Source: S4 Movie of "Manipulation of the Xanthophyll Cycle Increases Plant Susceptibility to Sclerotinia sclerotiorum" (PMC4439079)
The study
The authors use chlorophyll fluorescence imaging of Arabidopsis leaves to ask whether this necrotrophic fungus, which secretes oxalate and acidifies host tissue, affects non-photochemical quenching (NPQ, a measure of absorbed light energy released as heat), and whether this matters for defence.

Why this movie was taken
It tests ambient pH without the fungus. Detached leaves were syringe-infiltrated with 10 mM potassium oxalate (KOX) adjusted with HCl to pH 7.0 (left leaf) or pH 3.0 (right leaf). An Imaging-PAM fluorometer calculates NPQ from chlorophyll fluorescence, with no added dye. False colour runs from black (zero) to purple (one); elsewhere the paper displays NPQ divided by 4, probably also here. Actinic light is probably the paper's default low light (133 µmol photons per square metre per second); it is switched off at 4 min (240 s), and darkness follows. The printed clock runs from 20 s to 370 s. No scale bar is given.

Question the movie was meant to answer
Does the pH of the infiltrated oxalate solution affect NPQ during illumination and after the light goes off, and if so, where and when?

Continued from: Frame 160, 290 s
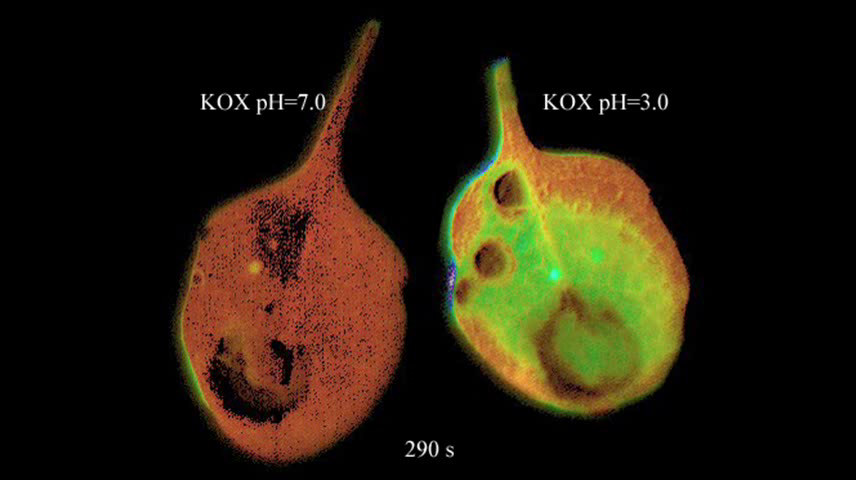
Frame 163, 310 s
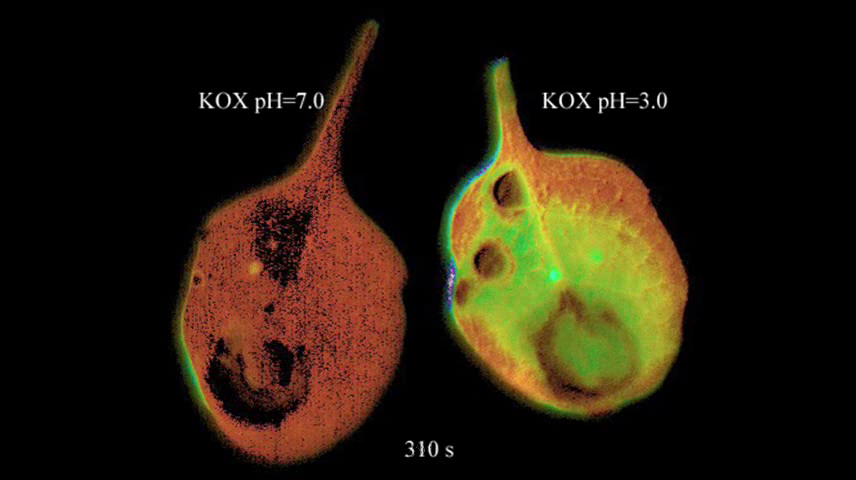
At pH 7.0, chloroplasts are near the floor of measurable heat dissipation 70 s into darkness. Zero readings thicken beside the midrib, along the crescent and across the blade, but the remaining mesophyll drops very little, so the fast PsbS-dependent relaxation is essentially over. The scattered speckles could still be noise, but the dense patch beside the midrib returns in the same place. Cells there probably do relax more completely, or began with a slightly quenched reference.

At pH 3.0, the acid-infiltrated central blade keeps substantial NPQ but is still fading steadily on both sides of the midrib. Mesophyll between the upper lateral patches and the midrib fades too, from a higher level, and only that inside the ring barely changes. The petiole-side margin has nearly stopped falling. The leaf therefore holds two main populations of chloroplasts: marginal ones that relaxed quickly and central ones with a slow or lasting component. Persistent lumen acidity, retained zeaxanthin, or photosystem II damage from acid could each sustain that remainder; its slow fade argues against damage alone.

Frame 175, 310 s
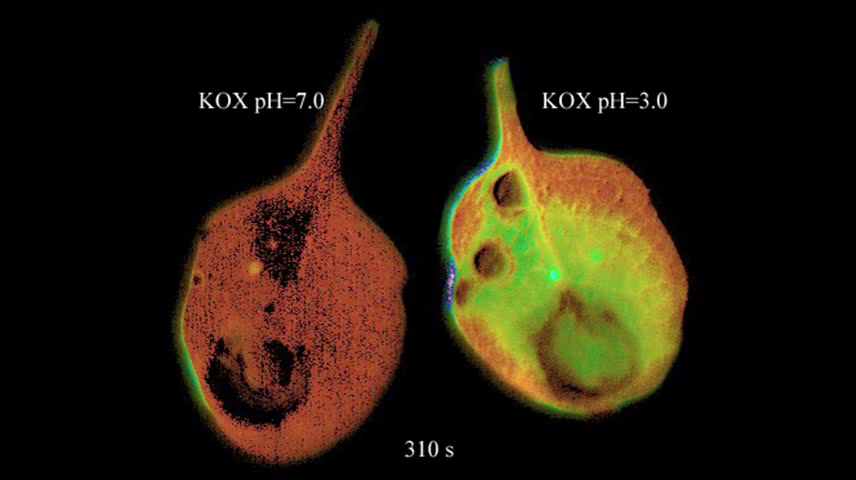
Chloroplasts in neither leaf show further relaxation, because the clock still reads 310 s and the same dark reading is being held. It cannot show whether the acid-infiltrated central blade is still slowly losing heat dissipation or has settled at a lasting remainder.

Read against the light period, the zero values at pH 7.0 have two different histories. Mesophyll beside the petiole-side midrib built substantial NPQ and then lost it, so its zero reflects reversible quenching that has switched off. Much of the crescent never built much, so its zero more likely reflects impaired chloroplasts. At pH 3.0, the lateral patches and the ring likewise stay low beside mesophyll that retains NPQ. Retention therefore appears where chloroplasts had first developed quenching; acid infiltration evidently does not raise NPQ everywhere, though whether acid itself injured the patches remains open.

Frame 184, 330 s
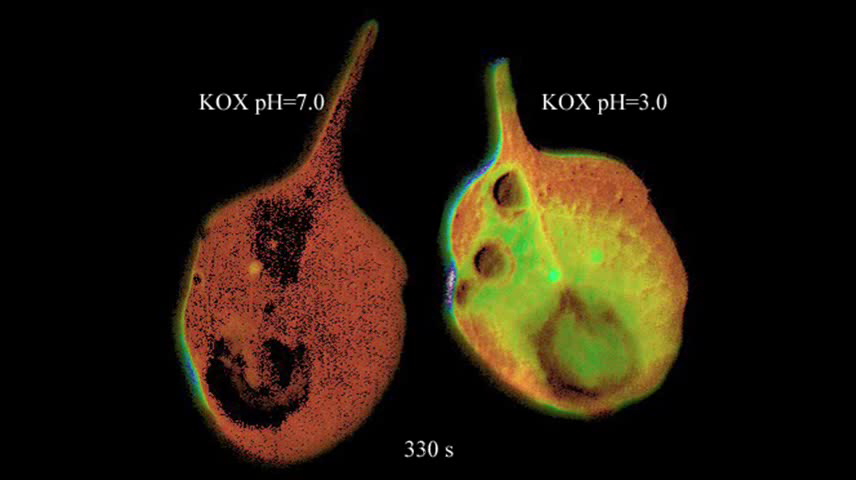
Chloroplasts in the acid-infiltrated central blade still hold substantial heat dissipation 90 s into darkness, and what they lose is becoming smaller. Over these 20 s, NPQ slips a little on both sides of the midrib, less in the outermost part, which is already low, and least inside the ring. A slowly reversing part is probably running down above a longer-lived remainder. That would fit protons leaving the lumen slowly, perhaps with zeaxanthin stabilising the quenched antennae. Mesophyll between the upper lateral patches and the midrib stays highest apart from small spots, perhaps through a higher acid dose, though neither was measured.

Most mesophyll at pH 7.0 stays near zero. The dense zero area beside the midrib holds its place, as expected if gradient-dependent quenching is finished there, but the zeros along the crescent spread into the mesophyll it encloses. Those cells had built moderate NPQ, so their maximal fluorescence is still recovering to its reference or past it. NPQ rises along that leaf's margin beside the crescent, but only in a thin edge, and the edge facing the same way at pH 3.0 also brightens, so slight leaf movement is likelier than chloroplasts rebuilding quenching in the dark.

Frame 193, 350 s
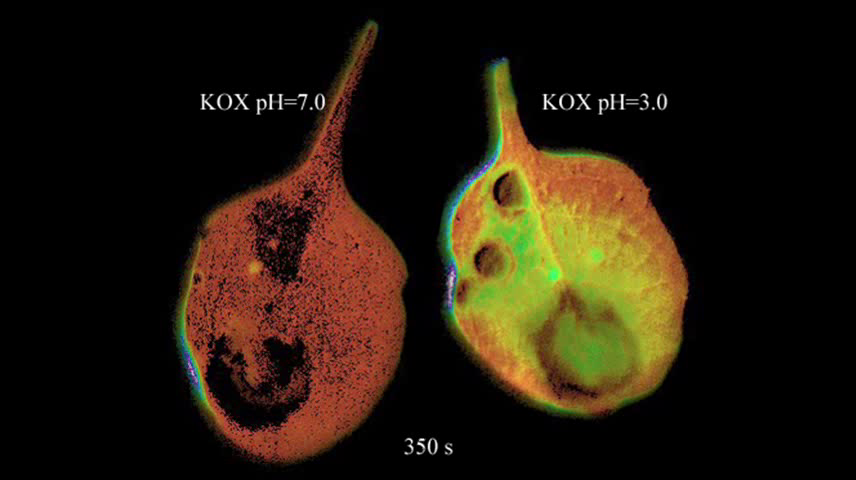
Chloroplasts in the acid-infiltrated central blade have now kept part of their heat dissipation for 110 s in darkness, within the 1 to 3 min that PsbS-dependent quenching normally takes to relax (PMC5727089) but long after pH 7.0 mesophyll finished. NPQ slips slightly more on both sides of the midrib, including between the lateral patches and the midrib, while mesophyll inside the ring nearly holds. The shrinking steps favour a long-lived remainder beneath a slow component. If acid is keeping the lumen below about pH 6, violaxanthin de-epoxidase could also stay active in the dark, since the plant enzyme shows no activity above that pH (PMC3338714), and keep making zeaxanthin from violaxanthin, a precursor of the defence-related hormone abscisic acid. That is a guess, since NPQ does not measure pigments.

At pH 7.0, most mesophyll stays at the floor: the scattered zeros rearrange with little net trend, supporting noise, and the area beside the midrib persists. Inside the crescent, however, zeros keep spreading through the enclosed mesophyll, so fluorescence there is still recovering. The marginal edge beside the crescent strengthens but stays thin, still suggesting leaf movement rather than renewed quenching.

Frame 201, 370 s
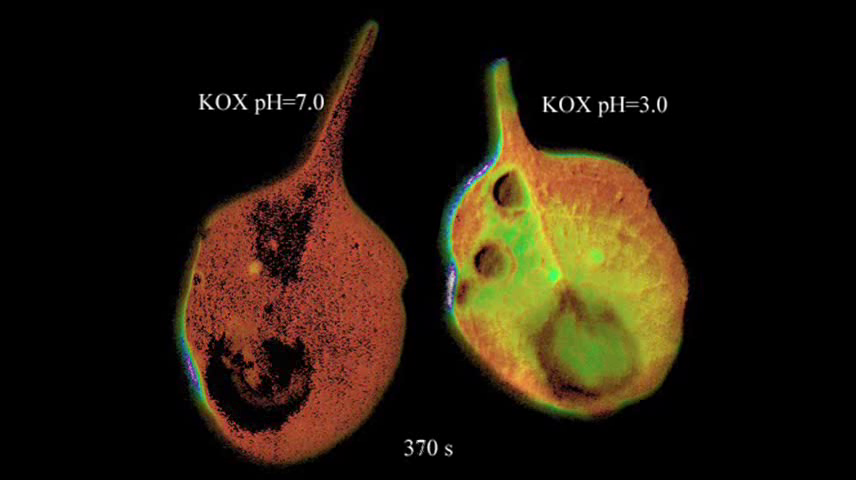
Chloroplasts in the acid-infiltrated central blade have nearly stopped losing measurable heat dissipation: between 110 and 130 s of darkness NPQ slips only slightly further, on both sides of the midrib, and each dark step since 50 s has been smaller than the one before. The slowly relaxing component is running out above a remainder that pH 7.0 mesophyll lacks. Lasting lumen acidity, retained zeaxanthin or photosystem II damage could each hold it there; pigment measurements or mutants lacking violaxanthin de-epoxidase or PsbS would help separate them.

Most mesophyll at pH 7.0 stays near zero, so its light-built quenching was almost entirely reversible, and zeros have now spread through most of the tissue enclosed by the crescent. In this pair of leaves, pH 3.0 therefore goes with earlier and higher NPQ in the light and slower, incomplete relaxation in the dark, both mainly in the central blade. Acid also changes oxalate itself, which is mostly singly protonated at pH 3.0 and fully ionised at pH 7.0, so its entry into cells may differ too. The movie cannot separate that from acidity alone.

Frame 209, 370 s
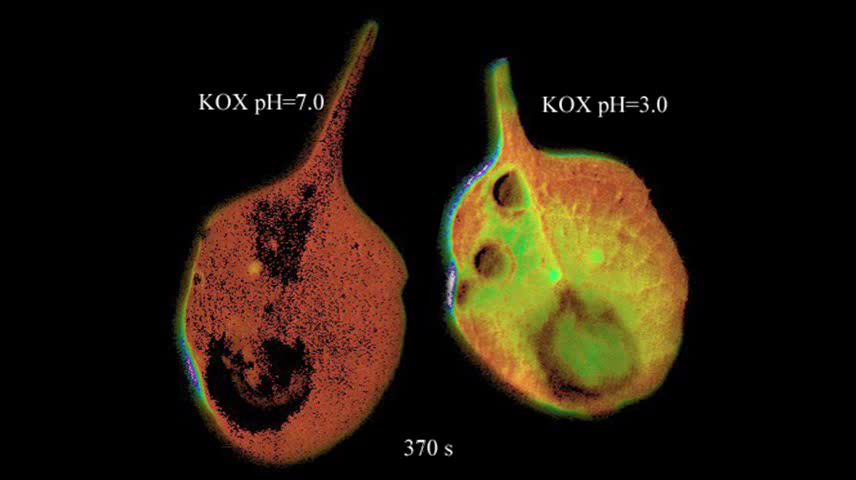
Chloroplasts in neither leaf show further relaxation, because the clock still reads 370 s and this last dark reading is being held. It cannot show whether quenching in the acid-infiltrated central blade would fade over the following minutes, as it might if zeaxanthin were slowly converted back, or persist, as damage to photosystem II would predict.

The held reading does show that the margin of the pH 3.0 leaf, though it relaxed quickly, still keeps slightly more NPQ than most pH 7.0 mesophyll. A little acid probably reached those cells too, or the two leaves simply differ; with one leaf per treatment, the movie cannot decide. At pH 7.0, a small round spot beside the midrib also retains some NPQ, so slow relaxation can occur locally without acid, perhaps at a minor wound. Such spots are tiny, however, whereas retention at pH 3.0 spans most of the central blade.

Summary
Light drives protons into the thylakoid lumen, where acidity activates PsbS and zeaxanthin formation, so photosystem II antennae release more energy as heat, measured here as NPQ. By 20 s NPQ was low and even at pH 7.0, but already higher across the central blade at pH 3.0. The 40 s picture almost certainly repeats the 20 s reading. From 60 s both leaves kept building NPQ, except a marginal strip near the pH 3.0 tip, which lost some from about 120 to 180 s. By 240 s the pH 7.0 petiole-side half and the pH 3.0 margin had narrowed the gap, while the central blade still led. Injured-looking marks in both leaves stayed low.

Darkness separated the tissues. By 250 s pH 7.0 mesophyll had lost much of its NPQ, and by 290 s nearly all, as expected when the proton gradient collapses. The pH 3.0 margin also relaxed quickly. The central blade held at first, then declined from 270 s in ever smaller steps on both sides of the midrib, and still kept clear NPQ at 370 s.

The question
In this pair of leaves, lower pH goes with higher NPQ in the light and slower, incomplete relaxation in darkness. The effect lies mainly in the central blade, probably the infiltrated zone. The light difference is strongest early (20 to 120 s) and smaller by 240 s. The dark difference appears at 250 s, is plain at 270 to 310 s, and is smaller but still present at 370 s.

The movie answers the question only partly. Where and when are clear, but there is one leaf per treatment, no uninfiltrated leaf and no acid without oxalate. NPQ is counted from a reference taken after infiltration, oxalate ionisation changes with pH, and NPQ alone cannot identify lumen acidity, zeaxanthin or photosystem II damage as the cause.

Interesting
First, in the petiole-side half of the pH 3.0 leaf the midrib divides retention: mesophyll between it and the upper lateral patches keeps more NPQ than the other side (290 to 370 s), though both fade. Below the patches there is no such difference. The cause, perhaps a larger acid dose because veins limit infiltrate spread, is a guess. Infiltrating a pH-sensitive dye would map the dose.

Second, mesophyll inside the pH 3.0 ring rises slightly when the light goes off (240 to 250 s) and is back at its light level by 370 s. Quenching there does not need the light, and acid may even support zeaxanthin formation in the dark. I am confident of the retention and fairly sure of the small rise, but its cause is open; the lesion in this study's infected leaf at low light also rises slightly. Sampling pigments there, and repeating in npq1 and npq4 mutants, would test this.

Third, near-zero cores of the lateral patches shrink in the light (20 to 240 s), so some chloroplasts are delayed rather than dead. I am sure of the shrinkage, not of its cause. Fv/Fm maps, viability staining and mock syringe pressure would separate acid from mechanical injury.

